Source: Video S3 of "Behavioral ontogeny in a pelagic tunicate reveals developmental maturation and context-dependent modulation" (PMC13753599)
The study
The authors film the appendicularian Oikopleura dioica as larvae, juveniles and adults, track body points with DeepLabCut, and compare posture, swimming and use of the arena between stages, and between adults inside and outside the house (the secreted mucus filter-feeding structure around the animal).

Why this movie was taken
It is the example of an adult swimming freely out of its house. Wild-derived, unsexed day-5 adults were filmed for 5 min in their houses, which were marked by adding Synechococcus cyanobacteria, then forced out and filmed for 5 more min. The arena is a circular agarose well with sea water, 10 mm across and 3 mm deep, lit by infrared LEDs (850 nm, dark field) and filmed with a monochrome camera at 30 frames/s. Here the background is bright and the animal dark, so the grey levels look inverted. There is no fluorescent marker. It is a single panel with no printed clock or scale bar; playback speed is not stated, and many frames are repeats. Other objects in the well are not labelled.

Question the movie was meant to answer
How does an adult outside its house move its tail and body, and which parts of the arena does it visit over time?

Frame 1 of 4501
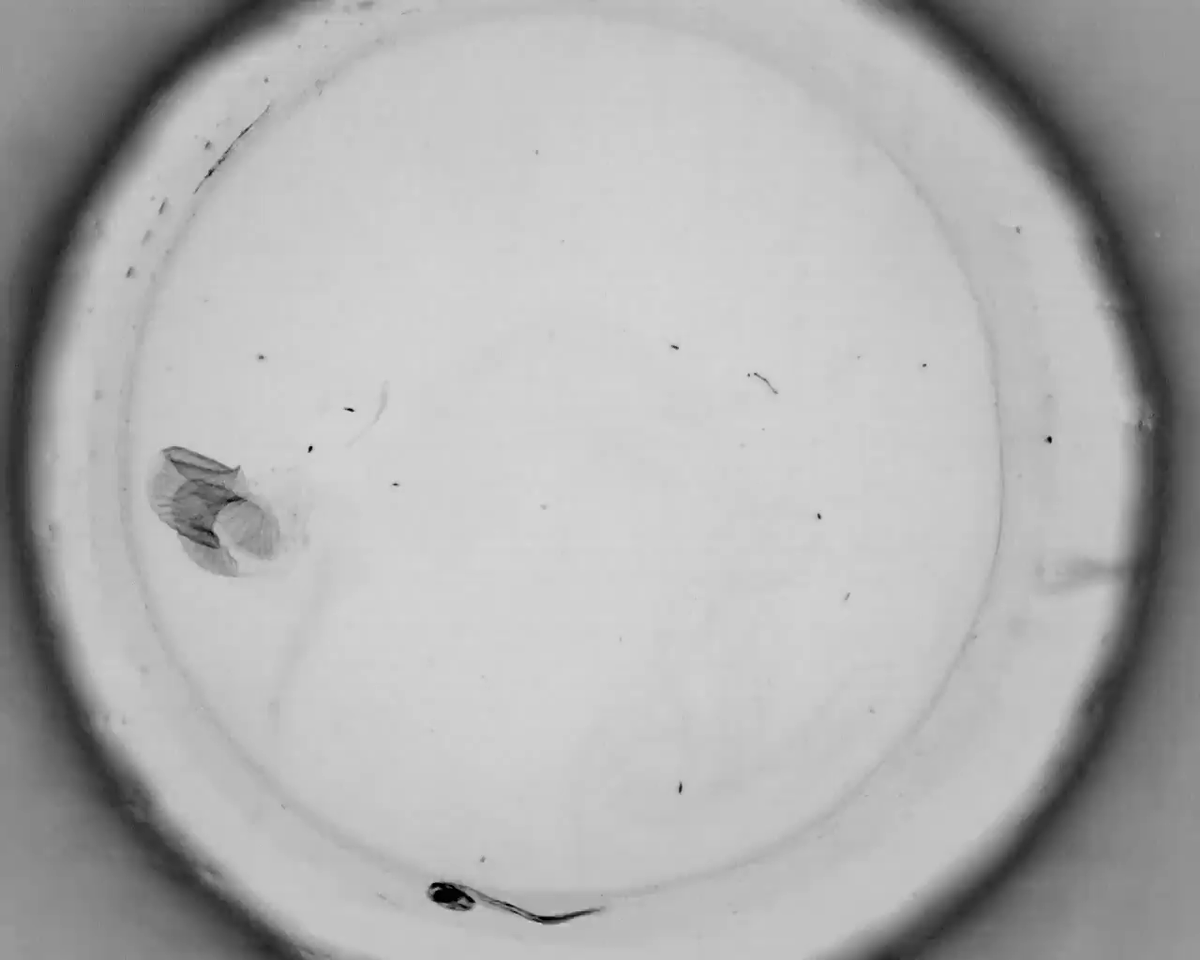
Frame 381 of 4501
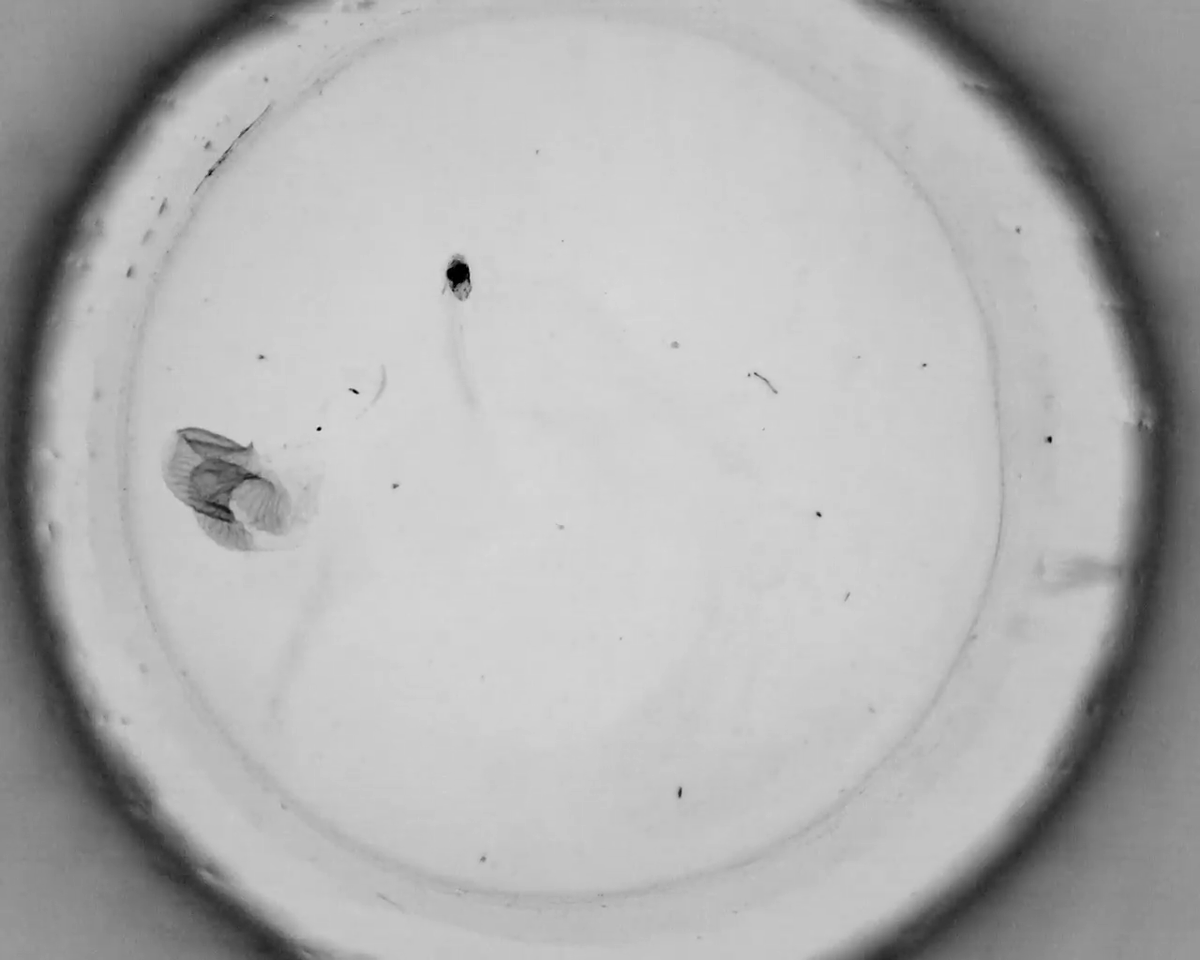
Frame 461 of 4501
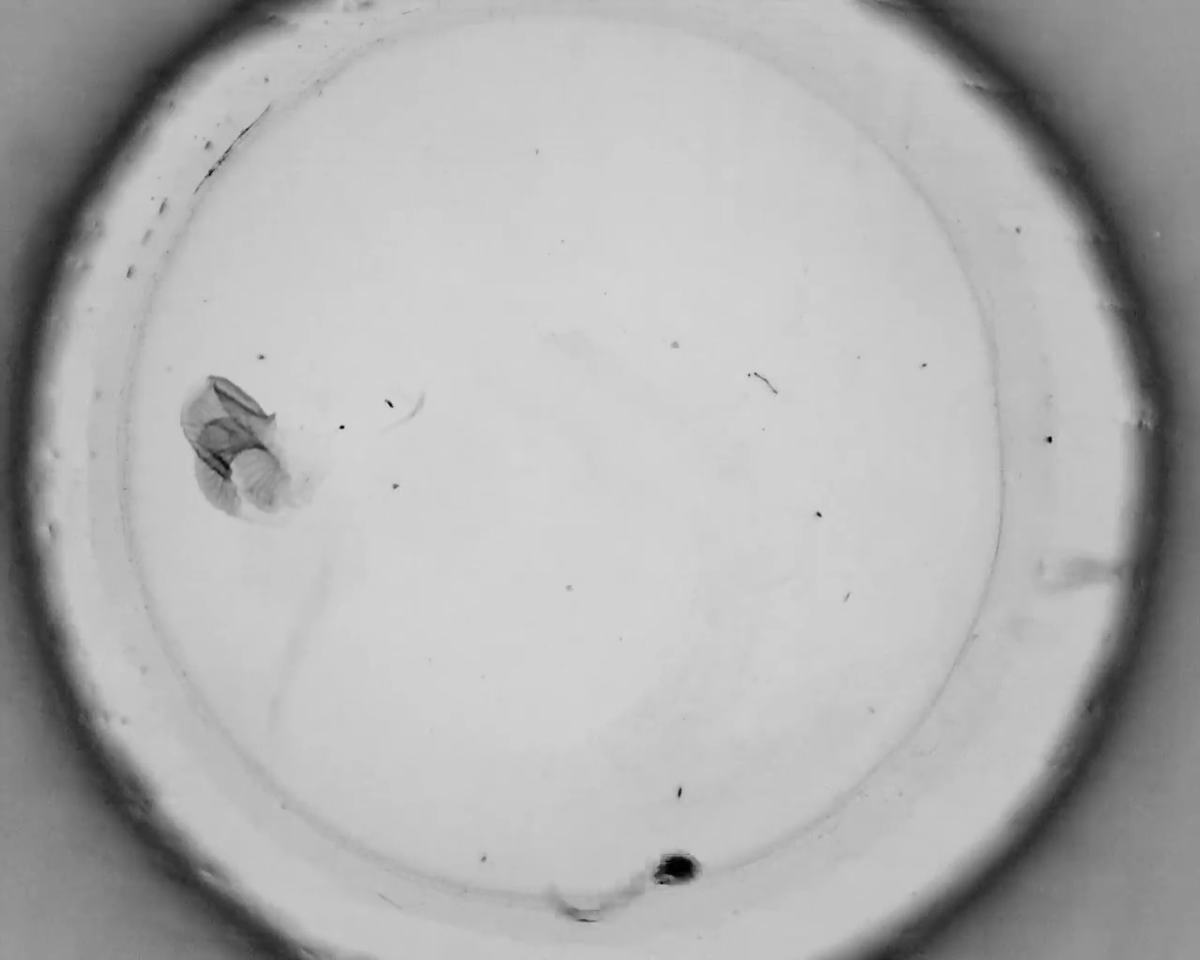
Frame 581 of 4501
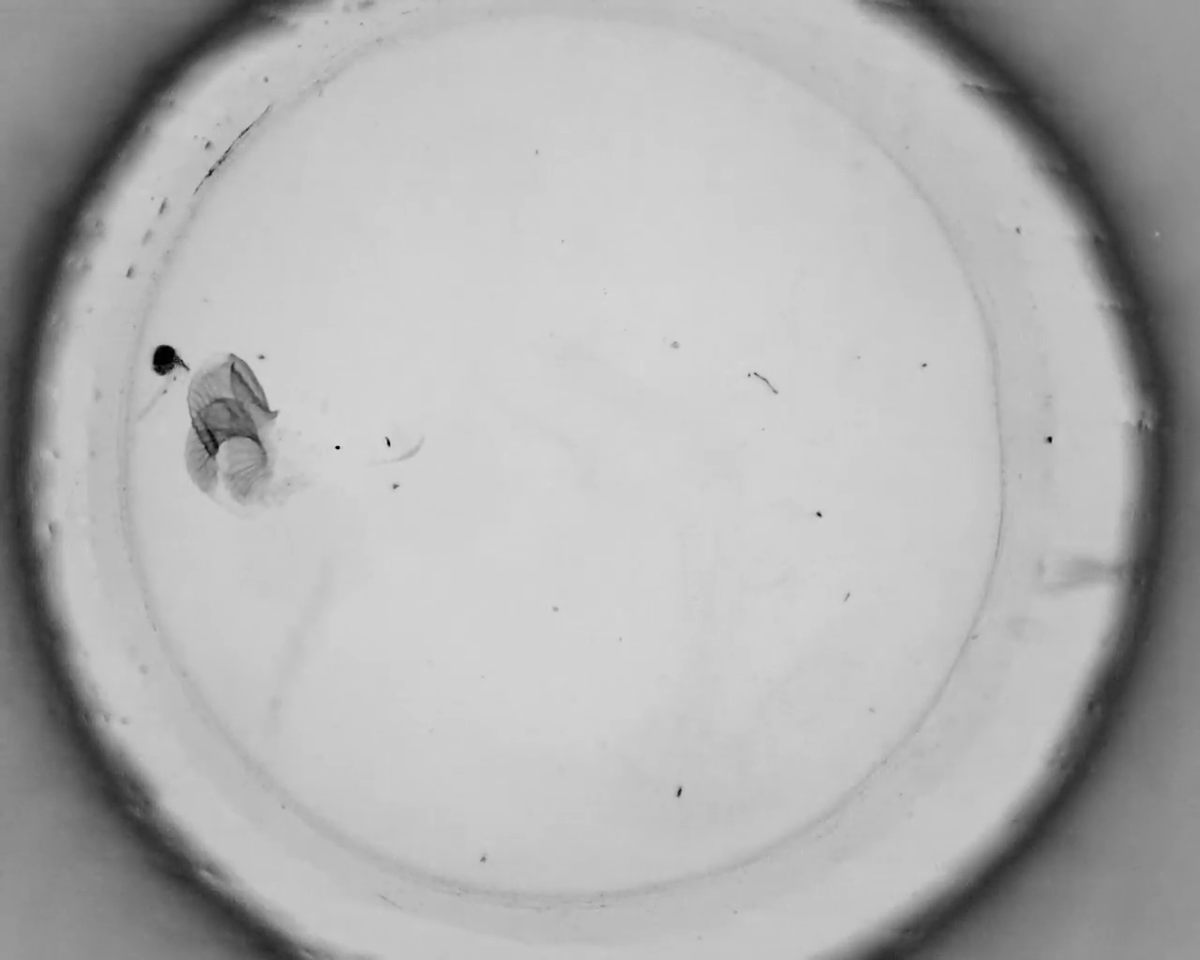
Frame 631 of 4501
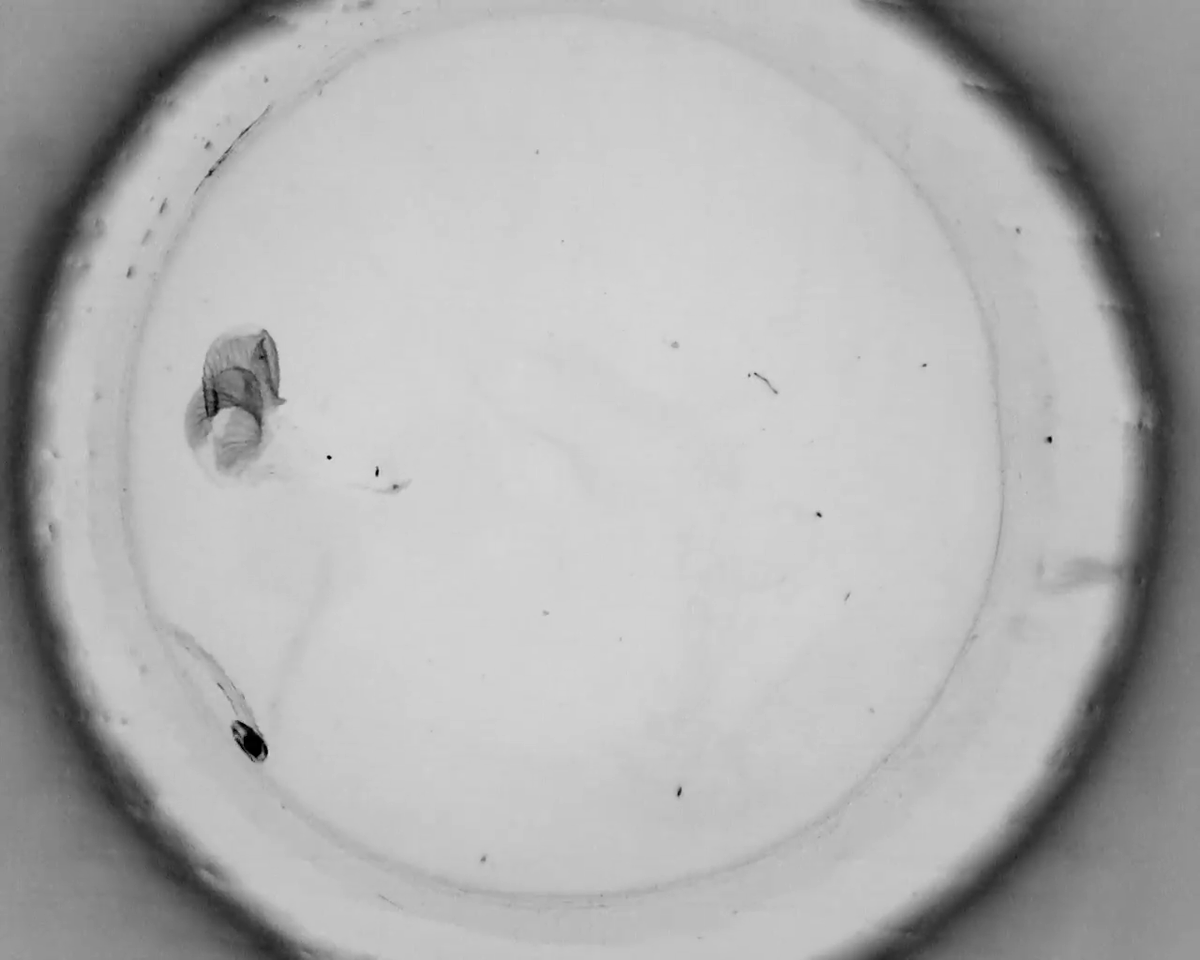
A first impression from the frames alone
Tail darkness and visible curvature go together: dark tails look strongly curved, pale tails look straight. In the frames, the darkest, sharpest tails are usually the clearly curved ones (1, 515, 901, 1672, 1929, 3701, 4221, 4243), while the faintest are usually nearly straight (381, 772, 2701, 2829, 3331, 3472, 4411). From established anatomy, the tail is a flat blade that bends mainly perpendicular to its face. Inference: an edge-on tail shows its bends in the image plane, while a face-on tail hides them toward or away from the camera. Apparent straightness during a run may then be a roll artefact, and tracked 2D tail angles would under-report bending in some poses. Intermediate cases (1286, 3858, 4501: pale but arched) mean the coupling is not absolute.

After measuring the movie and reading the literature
Pale tails often look straighter, cause unsettled
In one free-swimming tunicate filmed from above, pale tails more often look straight than dark tails, but with many exceptions; a changing view of the ribbon-like tail probably contributes, while motion blur or truly straighter swimming are not ruled out.

Two tests come first. No side view exists, so roll cannot be shown directly. And the available test against motion blur went partly against the proposed explanation.

The adult Oikopleura tail is a flexible ribbon that, the source paper says, beats dorso-ventrally after metamorphosis. An overhead camera should see its bends when the animal lies on its side and miss them when it swims back or belly up. The first reader proposed that darkness tells which view is shown.

I could measure 413 of 563 decoded frames of one animal. Pale tails were nearly straight (under 60 degrees of summed bend) in 58 of 138 samples, dark tails in 16 of 138. But 34 of 138 pale tails bent by 90 degrees or more and 49 of 138 dark ones by less. The correlation, 0.37 over all samples, is 0.24 over 50 block medians. It is a tendency, not a rule. Digitally fading dark tails removed only 8-11 degrees of bend, so faintness alone is not the cause.

What supports view angle? Tails project shorter when the trunk looks mirror-symmetric (-0.54). This holds when the animal is still (-0.60; -0.72 over 18 episodes), where blur should be small. Four of 50 randomly chosen crops show a pale shaft with a crosswise dark end, which I read as a ribbon end turned along the line of sight. That reading is untested.

What speaks against darkness as the roll cue? Over all samples dark tails are narrower (7.5 px in the darkest quartile, 10-11 px in the others), but in the stillest 20% darkness goes with neither width nor trunk symmetry. There, the bend link is 0.43 by sample but 0.21 by episode, and pale tails are not shorter. Width never predicts bend (0.02), and total darkness across the tail varies about fivefold, which rolling a simple absorber cannot give. Dark tips are equally frequent in pale and dark tails. Blur, local defocus or real straight cruising may carry much of the pattern.

In two other out-of-house clips, pale tails are wider and shorter in both, but straighter in only one (mmc21 0.44; mmc20 0.00).

The paper measures 2D centrelines scaled to unit length; I found no roll correction in the text read or in supplementary Figs S1, S2 and S4-S9. That roll matters for 2D posture is known from fish (PMC4713831). What remains is a modest methodological caution for this animal and these clips; its effect on the published states is untested.

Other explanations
1) Motion blur of a beating tail: about 0.4 as a contributor. For: the width and symmetry links to darkness disappear in still samples, and the episode-level bend link is weak (0.21). Against: sample-level bend link in still samples is 0.43, and pale tails occur in still samples (769 and 2833 seen; 3081 and 4409 listed). 
2) Real behaviour, straight cruising in one body attitude: about 0.25; cannot be excluded with one camera. 
3) Segmentation bias against faint tails: about 0.15 as main cause. Against: fading removes about 8-11 of the roughly 43 deg gap. For: 17 of 91 faded tails failed and length shrinks by 8-14 px. 
4) Trunk-level defocus: about 0.1. Trunk edges are slightly sharper, not softer, with pale tails (-0.16 [-0.29, -0.01]). But sharpness also falls with bend (-0.29), and the tail may defocus alone. 
5) Background or rim shading: unlikely after subtraction and exclusions.

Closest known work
Nearest opened: PMC4713831 (passages), 3D tracking of larval zebrafish. Same: says a 2D-motion assumption restricts analysis, roll sets the plane of body bending, roll up to about 30 deg occurs. Differs: fish, several cameras, no darkness cue. 
PMC10688231 (opened, passages): O. dioica tail kinematics; notes free swimmers are hard to keep in a narrow focal plane and reports one such animal. No darkness-curvature relation in passages read. 
PMC13753599 (source, opened): dorso-ventral beat stated, no roll analysis. 
PMC4354980 (not opened, abstract listing only): rolling mouse sperm and waveform. 
Left as new: only the measured, modest darkness-bend and trunk-symmetry-length relations in a larvacean. Four searches returned no such report; this is limited coverage.

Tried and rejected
Mask width (area/length) showed no relation with darkness in the main movie (-0.01); replaced by FWHM, which then failed in still samples. Conservation of integrated darkness, a pure roll test, failed (0.86 with darkness; 0.84 in log units). Dropping 126 dark-tip frames leaves a bend link of 0.45 (n=287), so they do not create it. Tail-base offset has weak links, 0.13 [0.00, 0.27] with darkness and 0.23 [0.13, 0.33] with bend, too small to decide. Failed scripts were rerun; mmc21 timed out in a check and was redone in a check.

